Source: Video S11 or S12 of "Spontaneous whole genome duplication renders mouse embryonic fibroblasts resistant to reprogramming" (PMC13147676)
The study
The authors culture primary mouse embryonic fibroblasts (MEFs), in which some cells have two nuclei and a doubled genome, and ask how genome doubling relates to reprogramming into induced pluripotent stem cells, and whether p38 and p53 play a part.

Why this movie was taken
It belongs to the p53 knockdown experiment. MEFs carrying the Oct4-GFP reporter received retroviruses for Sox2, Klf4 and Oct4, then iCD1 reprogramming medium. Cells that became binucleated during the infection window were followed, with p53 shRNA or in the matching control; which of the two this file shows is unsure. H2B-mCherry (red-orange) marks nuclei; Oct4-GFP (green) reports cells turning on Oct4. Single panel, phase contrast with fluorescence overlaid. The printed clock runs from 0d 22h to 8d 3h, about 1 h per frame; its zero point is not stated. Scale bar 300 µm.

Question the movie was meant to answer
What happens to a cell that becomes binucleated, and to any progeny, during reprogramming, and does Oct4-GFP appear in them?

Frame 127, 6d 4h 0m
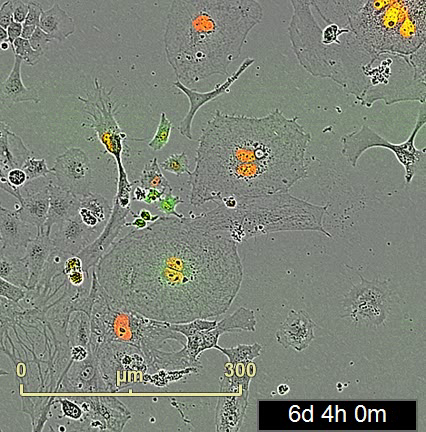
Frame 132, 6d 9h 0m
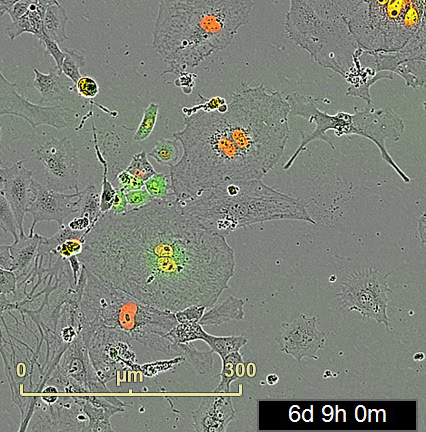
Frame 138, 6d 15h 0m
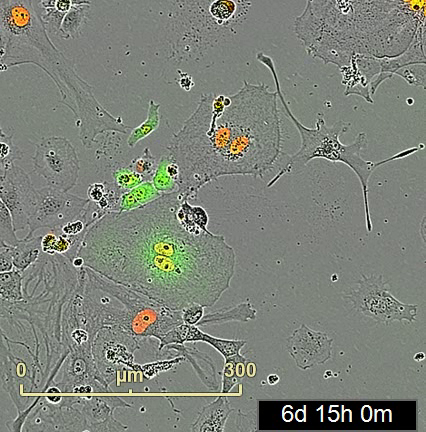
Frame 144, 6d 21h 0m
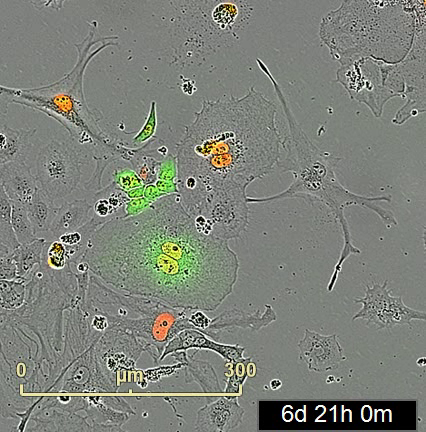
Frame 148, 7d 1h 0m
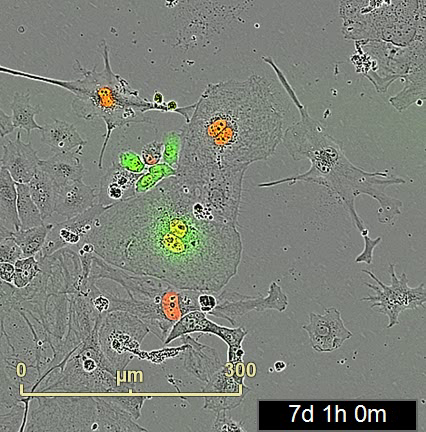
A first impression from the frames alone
A flat, undivided binucleated cell probably switches on Oct4-GFP without colony formation. Seen: from about 5d 21h GFP rises around and over both H2B-mCherry nuclei. It forms a smooth gradient into the cytoplasm, peaks around 6d 14-22h and falls to weak signal by 8d 3h. The cell never condenses chromatin, divides, shrinks or compacts. Established: reprogramming cells usually become small, proliferative and epithelial before stable Oct4 expression. Inference: the Oct4 reporter may open in a cell that stays fibroblast-like and out of the cycle, giving a transient or abortive activation. The other broad binucleated cell has similar perinuclear granules but no comparable rise, which argues against simple autofluorescence.

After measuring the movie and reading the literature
Flat two-nucleus cell lights up Oct4-GFP undivided
One large flat cell with two nuclei, probably formed when two fibroblasts fused rather than by a failed division, switched on the Oct4-GFP reporter for about two days without dividing or forming a colony.

Not testable here: raw GFP, emission spectrum, Oct4/Nanog stain, DNA content. The case rests on one cell: 1 of 2 persistent binucleated cells measured in this movie, 0 in sampled frames of five others.

What is seen. In the lower broad cell, green around the nuclei stays near 5-10 units until about frame 120, climbs to 53.5 by frame 140 and falls to 13.5 by the end. Another granular binucleated cell and a bright mononucleated cell show no rise, which argues against bleed-through and display change. The signal is diffuse. The cell keeps two nuclei and a flat outline to frame 174. Real reporter expression is the best reading.

What went against the first reader. The cell's green drops 66%, but the neighbouring colony drops 47% over the same time, so 'transient' is weaker than the rise. The nuclei enlarge, but so do the control nuclei, so this says nothing about the cycle.

The cell probably did not become binucleated by failed division. At frames 17-19 a labelled cell meets granular material. A pale second nucleus then appears with 0.30 of its neighbour's H2B-mCherry and reaches 0.66-1.0 by frames 51-78; the upper cell's sister nuclei stay at 0.77-1.0. Unequal label that evens out fits a shared cytoplasm after fusion. Against it: the ratio falls back to 0.71-0.80 after frame 60, the labelled nucleus jumps about 63 um in one hour, membrane merging is not seen, and a missed mitosis is possible. I give fusion about 75%.

The general phenomenon is ordinary. Flat Oct4-GFP cells without compact colonies appear in three of five other movies. One mononucleated cell in MOESM10 brightens over three days with no division in sampled frames, and Fig 2B shows spread GFP+ cells before a colony.

Matching Fig 4F makes this very probably the control-shRNA movie; the paper follows the upper cell, which divides and dies. It counts GFP+ colonies only. This cell makes none and, if a fusion product, falls outside the paper's class, so it does not contradict the paper. It shows only that in this cell two nuclei did not prevent reporter opening. Oct4-GFP in undivided two-nucleus cells is known from ES-cell heterokaryons (PMC3605571). New is one case, probably MEF-MEF, under retroviral factors. Next test: score H2B equality at birth and peak GFP for every binucleated cell in the raw files.

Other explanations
For the green: 1) autofluorescence of granules or stress, about 8%: debris here is sharp-edged green-yellow, this signal is diffuse; a granular binucleated control stays flat, but no spectrum exists. 2) mCherry bleed-through, <2%: bright mononucleated control has no green. 3) Light or GFP from the adjacent colony, about 3%: signal is centred on the nuclei. 4) Display or illumination change, <3% for the rise, a likely contributor to the fall. 5) Fusion with a GFP+ colony cell, <3%: two nuclei throughout. For the two nuclei: cytokinesis failure with unequal or unevenly focused H2B, about 15% (no rounding seen f10-21, but f18 shows a dark retracted cell and 1 h sampling can miss mitosis); two overlapping cells, about 10% early on (less likely later: one outline).

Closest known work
Nearest opened: PMC3605571 (passages): mouse B-cell x ES-cell heterokaryons re-express a silent somatic Oct4-GFP within 2-3 days, while nuclei are still separate. Same: reporter on in an undivided two-nucleus cell. Differs: ES partner supplies the reprogramming; here probably two MEFs with retroviral Sox2/Klf4/Oct4. PMC13147676 (opened; source): same reporter and system, flat GFP+ mononucleated precursors, binucleated cells scored only for colonies. Abstract or title only, not opened: PMC2527997 (heterokaryon reprogramming before nuclear fusion), PMC5085977 (live imaging of MEF x ES hybrids). Left as new: a single case of Oct4-GFP rise in an undivided binucleated, probably fused, MEF during factor reprogramming; not found in searches of open titles and abstracts.

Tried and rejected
Bleed-through and whole-field scaling for the rise (controls flat). A purely private decline (colony also falls). Nuclear growth as evidence of DNA synthesis (controls also grow). A binucleated repeat in MOESM7: binucleated cells there show no rise in sampled frames. An mCherry-negative flat cell in MOESM7 turned green, then rounded and apparently died by f128: flat, but not shown to be binucleated. Not done: systematic H2B-equality and peak-GFP count over all binucleated cells; six other movie files unopened.

